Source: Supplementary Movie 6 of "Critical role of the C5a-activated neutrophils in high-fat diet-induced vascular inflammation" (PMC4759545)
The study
The authors feed mice a high-fat diet or normal chow, film the femoral artery of living, anaesthetised animals by intravital fluorescence microscopy, and test whether and how diet affects the interaction of leukocytes with the artery wall.

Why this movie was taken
It is the normal-chow control for the 4-week time point of a diet series (1, 2, 4 and 8 weeks), paired with a movie of a mouse on high-fat diet. The animal is a wild-type male C57BL/6 mouse, put on its diet at 7 weeks of age. Rhodamine 6G, a fluorescent dye used to make leukocytes visible, was injected into the right femoral vein; the left femoral artery was viewed at the level of the epigastric branch with a 20x water-immersion objective. Single greyscale panel, no labels, clock or scale bar. The methods state 1 min recordings at 5 frames per second; this file has 60 frames, so its true frame interval is unsure.

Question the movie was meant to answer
Do leukocytes roll along or adhere to the femoral artery wall in a mouse fed normal chow for 4 weeks, and how many?

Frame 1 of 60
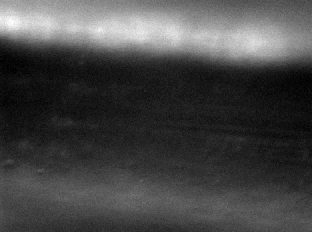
The femoral artery here is a fast, pulsatile conduit whose endothelium normally gives passing leukocytes little to hold. The dark, broad band crossing the field is most likely its lumen and near wall. It lies between a strongly fluorescent strip along one flank, probably dye-loaded perivascular tissue or the neighbouring femoral vein, and a dimmer strip along the other. Rhodamine 6G collects in energised mitochondria, so leukocytes take it up while red cells, which lack mitochondria, stay dark; platelets, endothelium and muscle can also stain.

In other inflamed vessels, endothelial P- and E-selectin catch leukocytes and let them roll, then chemokine-activated integrins bind ICAM-1 and VCAM-1 and stop them. High arterial shear makes capture hard unless the endothelium is activated. The experiment asks whether four weeks of normal chow leaves this artery unactivated, as the baseline for high-fat feeding.

At the start, the wall carries no dense layer of bright, round cells. Only a few faint specks and smudges appear, mainly toward the dimmer flank; they could be leukocytes, platelets or stained wall cells. One frame cannot separate these, or rolling from adhesion: a rolling cell should creep downstream, an adherent one stay fixed to the wall, and free-flowing cells would probably streak or vanish between frames.

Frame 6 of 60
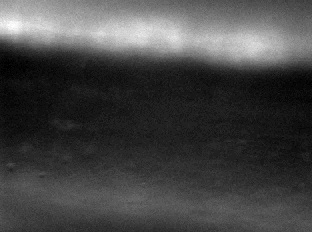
The artery wall is not visibly capturing leukocytes over this interval: no bright round cell arrives, creeps along the vessel or comes to rest. The two small specks near the dimmer flank and the elongated smudge nearer mid-vessel nearly keep their spacing and shift in step with the bright strip, so they are carried by the tissue rather than rolling on endothelium. They could be firmly adherent cells, but their faint, irregular look fits stained wall or perivascular cells at least as well.

Both flanks move the same way with little change in the distance between them, so the vessel is being displaced, probably by breathing or the pulse, rather than clearly dilating.

The brighter strip behaves differently: faint patches within it travel along the vessel in one direction, about ten times less than a crossing of the field per frame, over a background that stays put. That suggests a second, slower-flowing vessel, most likely the femoral vein, with out-of-focus dye-loaded cells.

Faint lengthwise streaks in the dark band change from frame to frame and lie along the vessel, as fast arterial blood would make them, but they are too weak to count as leukocytes.

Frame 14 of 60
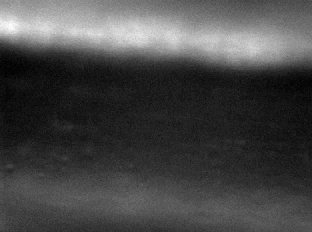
The artery wall still captures no leukocyte that can be identified: no bright round cell travels slowly along it or arrives and stays. The elongated mid-vessel smudge fades and is visible again in the same place, while specks near the dimmer flank sharpen and blur. One tiny speck farther along that flank shows for several frames without moving downstream, then is lost.

Fixed structures passing through focus explain this better than cells attaching and letting go, especially as texture in the bright strip sharpens and softens too. The smudge is weakest when some specks are clearest, so they probably lie at different depths in the curved wall or the tissue over it. Breathing or the pulse probably moves the vessel through focus.

Stationary adherent leukocytes remain possible, but the clearest speck has a bright and a dark side, unlike a simple dye-filled cell. The absence of visible rolling fits a weakly adhesive endothelium, although fast or dim cells could be missed.

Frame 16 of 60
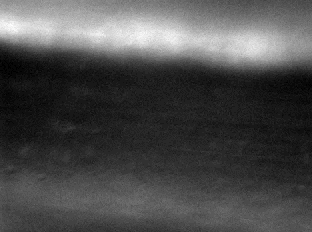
The artery wall still shows no identifiable leukocyte rolling or coming to rest, so this brief interval adds no capture event. The elongated mid-vessel smudge becomes crisper and then softens without moving downstream, while the specks near the dimmer flank fade on a different schedule. This again fits fixed wall or overlying structures at different depths passing through focus, because the bright strip's patches blur and brighten at the same time.

One faint speck shows at the far end of the dimmer flank only in the latest frame. It could be a leukocyte or platelet touching the wall, or another stained structure coming into focus; it would have to persist, or creep along the vessel, to count as an interaction.

Fine lengthwise streaks are slightly clearer now, which may reflect blood flow, but they do not resolve into cells. The endothelium therefore still looks weakly adhesive, though dim or fast cells could be missed.

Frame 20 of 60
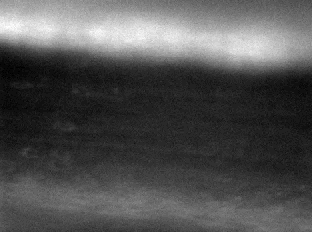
The artery wall still shows no leukocyte being caught. Instead, more of its fixed fine structure becomes visible. Specks toward the brighter flank, already present as a faint blur, sharpen together with specks near the dimmer flank, and none moves downstream. Since they sharpen in place, the near wall or overlying tissue has probably come into better focus, rather than several cells landing at once.

The lengthwise streaks behave differently: they lie on different lines across the dark band in successive frames, while the specks hold their sites. Blood smeared by fast flow would do this more readily than fixed fibres, although no single streak here is strong enough to call a cell.

The mid-vessel smudge stays put and at times resolves into a crescent with one brighter end, stretched along the vessel. Its length is roughly a fifth of the dark band's width, several times the width of a round leukocyte in the paired high-fat movie. A stained wall or adventitial cell, with dye-loaded mitochondria around an unstained nucleus, would fit, as would neighbouring small cells.

The speck at the far end of the dimmer flank reappears faintly near its earlier position, so it is not visibly rolling, but adhesion remains unproven.

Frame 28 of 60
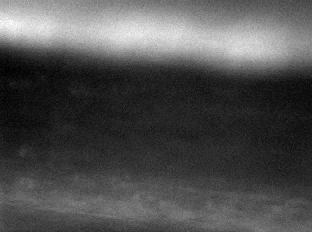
The artery still catches no visible leukocyte: none rolls in or settles. The mid-vessel smudge and the specks toward the brighter flank fade over several frames without moving downstream, while grain and fine lengthwise fibres sharpen in the dimmer flank. This opposite change fits the vessel shifting through focus, not adherent cells detaching together. A roundish patch in that flank emerges along with its surroundings, so it is probably part of the tissue, not a new arrival.

Before fading, one speck toward the brighter flank briefly resolves into a small oval with a darker centre, drawn out along the vessel. If real at this noise level, it fits dye-loaded mitochondria around an unstained nucleus. Arterial endothelium is known to align with flow, whereas medial smooth muscle mostly wraps around the vessel, so an endothelial or adventitial cell is likelier, though a flattened adherent leukocyte remains possible.

As the mid-lumen streaks weaken, others appear just inside the dimmer flank, along the vessel and on a different line from one frame to the next. Fast blood probably makes them; a fixed wall fibre should keep its line.

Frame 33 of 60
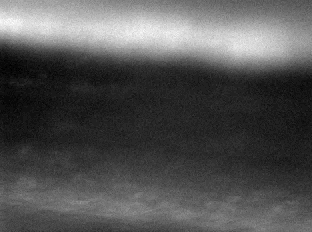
The artery wall again captures no visible leukocyte: no round cell arrives or travels along it. The group toward the brighter flank, faint earlier in this interval, becomes visible again in nearly the same places. The oval, the small speck beside it and the longer smudge farther along the vessel keep their spacing, so they had not detached when they faded. Meanwhile the speck near the dimmer flank softens without moving downstream, which again suggests that the two groups lie at different depths.

The oval and smudge look stretched along the vessel in several frames, which favours flow-aligned endothelial or adventitial cells over rounded leukocytes, although flattened adherent cells remain possible.

The brighter flank's edge shifts slightly outward and carries the oval and smudge with it; the mid-vessel smudge moves about as far, the dimmer flank less. Fixed marks are therefore displaced, so this is more than a blurred edge changing focus. Widening of the vessel could do this, but so could the tissue tilting or rolling as a whole, and the shift is only one or two per cent of the band's width.

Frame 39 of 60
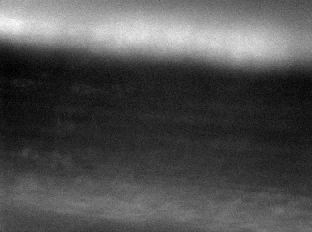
The artery wall still holds no leukocyte that can be seen to roll or newly stop. The stained structures already known toward the brighter flank, the oval and the longer smudge, keep their places and spacing throughout. The speck near the dimmer flank sharpens again at its old site, with fainter patches beside it, so it had not detached when it blurred.

Both groups are now recognisable together for several frames, so any depth difference between them must be small. Fibres in the dimmer flank soften by the end as the wall specks persist, again fitting a small focus shift rather than cells attaching.

Faint lengthwise streaks return across the dark band in some frames and just inside the dimmer flank in others. They change line from frame to frame while the specks stay, so blood smeared by fast flow is likelier than aligned wall structure, and neither would be adhesion. The long-lasting specks could still include adherent leukocytes, but the wall's visible capture of new cells remains nil.

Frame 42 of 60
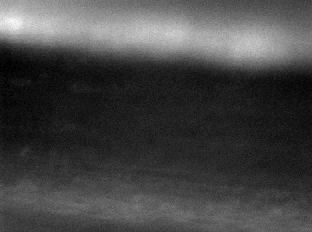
The artery wall still takes on no visible leukocyte: nothing round arrives, rolls or stops. The oval and longer smudge toward the brighter flank, and the speck near the dimmer flank, stay at their sites through every frame, as expected for resident wall cells, though firmly adherent leukocytes would do the same. The dimmer-flank speck ends slightly drawn out and tilted, a change too close to the noise to call cell spreading.

Both flanks and the dark band dim together by about a tenth in the last frame while these specks remain visible, so a drop in excitation or out-of-focus light is likelier than dye or cell loss.

Within the brighter strip, fixed end patches hold position while fainter patches travel steadily along the vessel, roughly two leukocyte widths per frame. Focus changes would not carry a pattern one way, so this strip probably contains flowing blood, most likely the femoral vein, with dye-loaded cells too blurred to resolve and perhaps slowed by its wall.

A thin line just inside the dimmer flank shows clearly in one frame and not in the next, probably a fast blood cell in the artery; it leaves no spot behind.

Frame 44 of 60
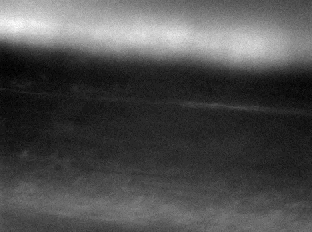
A dye-loaded blood cell, most likely a leukocyte, now appears to sweep through the artery without being held. In the latest frame only, a thin, nearly continuous line runs along the vessel from one side of the field to the other, passing close to the oval and smudge, which keep their places. A cell crossing the view within one exposure would smear like this; a rolling cell would advance in small steps and an adherent one would stay a spot. One frame cannot give its direction.

The line is about as thick as one round leukocyte in the paired high-fat movie. It is faint over one half, two to three times brighter over part of the other, and fades again before leaving the field, so the cell probably changed depth or speed, or two cells followed similar paths. A fibre coming into focus is less likely, because the line appears abruptly while its neighbours barely change.

This is the clearest sign so far that the dark band contains flowing lumen. It also separates the two vessels: here a cell crosses the whole field in one frame, while patches in the brighter strip advance only a small fraction of it. The flanks also brighten again, supporting a fluctuation in light or focus rather than dye loss.

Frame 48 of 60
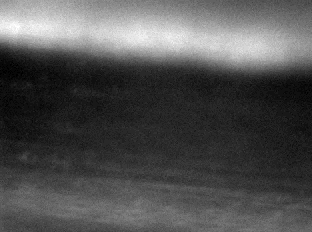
The artery did not hold the cell that swept through: its line is gone in the very next frame, leaving no spot along its path and no slower trail. This supports a free-flowing, dye-loaded leukocyte crossing within about one exposure, and makes a fibre coming into focus still less likely. The cell passed without any visible capture, as expected if this endothelium presents few working selectins or integrin ligands, though one transit cannot measure adhesiveness.

More blood cells probably follow, nearer the dimmer flank. A short streak shows there in one frame, and two frames later a longer, brighter one runs along a clearly separate line. Each is absent from the frame before, and the nearby wall marks move much less than the gap between them, so two transits fit better than one fibre coming into focus. Neither leaves a stopped cell.

The oval, longer smudge and dimmer-flank speck outlast these passages at their old sites, and more patches sharpen beside that speck by the end. They shift in the same direction as the brighter flank, so the tissue is probably moving and refocusing rather than gaining adherent cells.

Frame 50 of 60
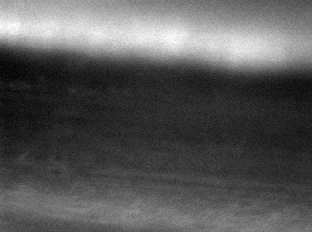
The artery wall still captures no visible leukocyte: no round cell arrives, rolls or stops. The oval and longer smudge toward the brighter flank hold their sites, though the smudge fades along its length until little more than a point at one end stands out. Because that end was already its brighter part, a resident cell drifting through focus explains this better than a new leukocyte or platelet landing there. The speck near the dimmer flank softens and looks drawn out, again without downstream movement.

The bright line beside the dimmer flank is gone, and another then shows on a different line while the wall marks there barely move, so fast blood cells passing singly are likelier than one fibre. The dark band also brightens slightly and faint streaks return, but none is as distinct as the full-width transit.

In the brighter strip, the middle patches advance together along the vessel, by two to three leukocyte widths, in the same direction as before. That is flow, not focus, and supports the vein: its dye-loaded cells move slowly enough to be followed from frame to frame, unlike those in the artery.

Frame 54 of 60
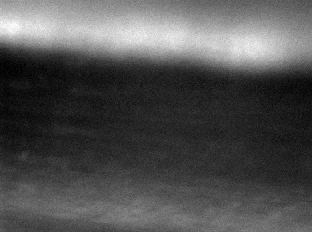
The artery wall still captures no visible leukocyte: no cell rolls in or newly stops. The speck near the dimmer flank sharpens, first as a tilted, drawn-out mark and then as a more compact spot, but it stays at its old site. A resident wall cell coming into focus would do this. A firmly adherent leukocyte is still possible, and its rounder look is too near the noise to show a cell changing shape.

The oval and smudge toward the brighter flank fade meanwhile, so the wall is probably tilting or shifting slightly through focus rather than shedding cells. A long line beside the dimmer flank shows at the start, where one lay just before, and is then lost. It could be a second cell on the same path or a fibre leaving focus; two frames cannot separate these.

A very thin lengthwise line shows briefly beyond the smudge midway through the interval. It could be another fast cell, but it is much weaker than the earlier transit. The short mid-vessel streak at the end lies where a faint mark already was, so it is probably not a passing cell. Patches in the brighter strip keep travelling along it, as venous flow would carry them.

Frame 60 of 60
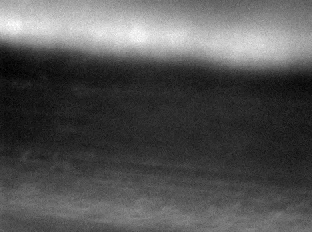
The artery wall ends the recording without a visible leukocyte rolling along it or newly stopping. The oval and smudge toward the brighter flank and the speck near the dimmer flank fade and return at their old sites.

Fast blood cells probably keep passing. Two bright lines appear beside the dimmer flank a few frames apart, each gone in the next frame. The second lies clearly nearer that flank than the first while the wall marks hardly move, so they are not one fibre recurring. A faint line beyond the smudge shows in one frame only and is too weak to count. None leaves a spot on the wall.

Within the brighter strip, broad patches still travel along the vessel, consistent with venous flow. The compact patch that becomes distinct at the end could be a dye-loaded cell nearer focus, or fixed tissue.

Overall, this clip shows one clear free-flowing cell and several fainter probable ones, no visible rolling in the artery and no proven adhesion, consistent with a weakly adhesive endothelium after four weeks of chow. The stationary specks could still include adherent leukocytes, and one short clip from one mouse cannot set a rate or reveal selectin or integrin-ligand levels.

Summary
A healthy artery keeps leukocytes moving. Fast flow pulls on any cell touching the wall, and quiet endothelium displays few selectins or integrin ligands to hold it. In this movie, no round cell visibly rolls along or newly settles on the femoral artery wall in frames 1–60. That is about 12 s at the stated 5 frames per second, or about 1 min if the file samples the whole stated recording.

Faint wall specks, an oval and a longer smudge fade and return at the same sites (for example, frames 16, 39, 48 and 60). They are probably resident wall or overlying cells passing through focus as the vessel moves. Marks near the dimmer flank also drift away from those near the brighter flank, mostly after frame 33, by about a twentieth of the band's width. The spread is uneven, so tilt or rolling is as likely as dilation.

Blood moves at two speeds. In the artery, a thin line one cell wide spans the field at frame 44 and is gone in the next frame, most likely a dye-loaded leukocyte swept past without being held. Fainter one-frame lines near the dimmer flank (for example, frames 40, 46, 48, 55 and 59) lie on different paths and are probably further passing cells. In the bright strip, blurred patches travel one way at roughly two leukocyte widths per frame, most likely slow flow in the femoral vein.

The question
The movie answers this partly. I count no visible rolling leukocytes and no new adhesion in frames 1–60. The paired high-fat movie shows about 12 compact bright spots per frame on its artery wall (7–17); none of the specks here comes near the brighter ones. Other work from this imaging setup found no significant adhesion in wild-type femoral artery, unlike fat-fed ApoE-deficient mice [PMC3591208].

Zero proven adhesion is not proven zero. In closely related work a leukocyte counts as adherent if still for at least 3 s [PMC4732655], so immobility alone cannot separate one from a stained wall cell. Dim, out-of-focus or fast cells could be missed. One clip from one mouse, set beside one high-fat clip, illustrates a difference but cannot give a rate or prove an effect of diet.

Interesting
1. The frame 44 line may report flow speed close to the wall. I am fairly confident that it is a moving cell, but not of its type or depth, and less confident about the fainter lines. High-speed imaging with labelled neutrophils or monocytes and platelets, plus a scale, would identify them and measure velocity.

2. The oval and smudge lie along the vessel, and the oval briefly showed a darker centre between frames 20 and 28. They may be flow-aligned endothelial or adventitial cells with stained mitochondria around the nucleus. Confidence is low to moderate, because flattened leukocytes remain possible. Endothelial, CD45 and nuclear labels with optical sectioning would separate these.

3. The bright flank probably contains a flowing vein: its patches move one way in every interval, while tissue in the dimmer flank does not. Confidence is moderate to high for flow, lower for whether the cells roll on the vein wall or drift in slow blood. Venules are known to support rolling far more readily than arteries, so focusing on this strip, with and without a P-selectin blocker, would test whether its cells roll while the artery's do not.

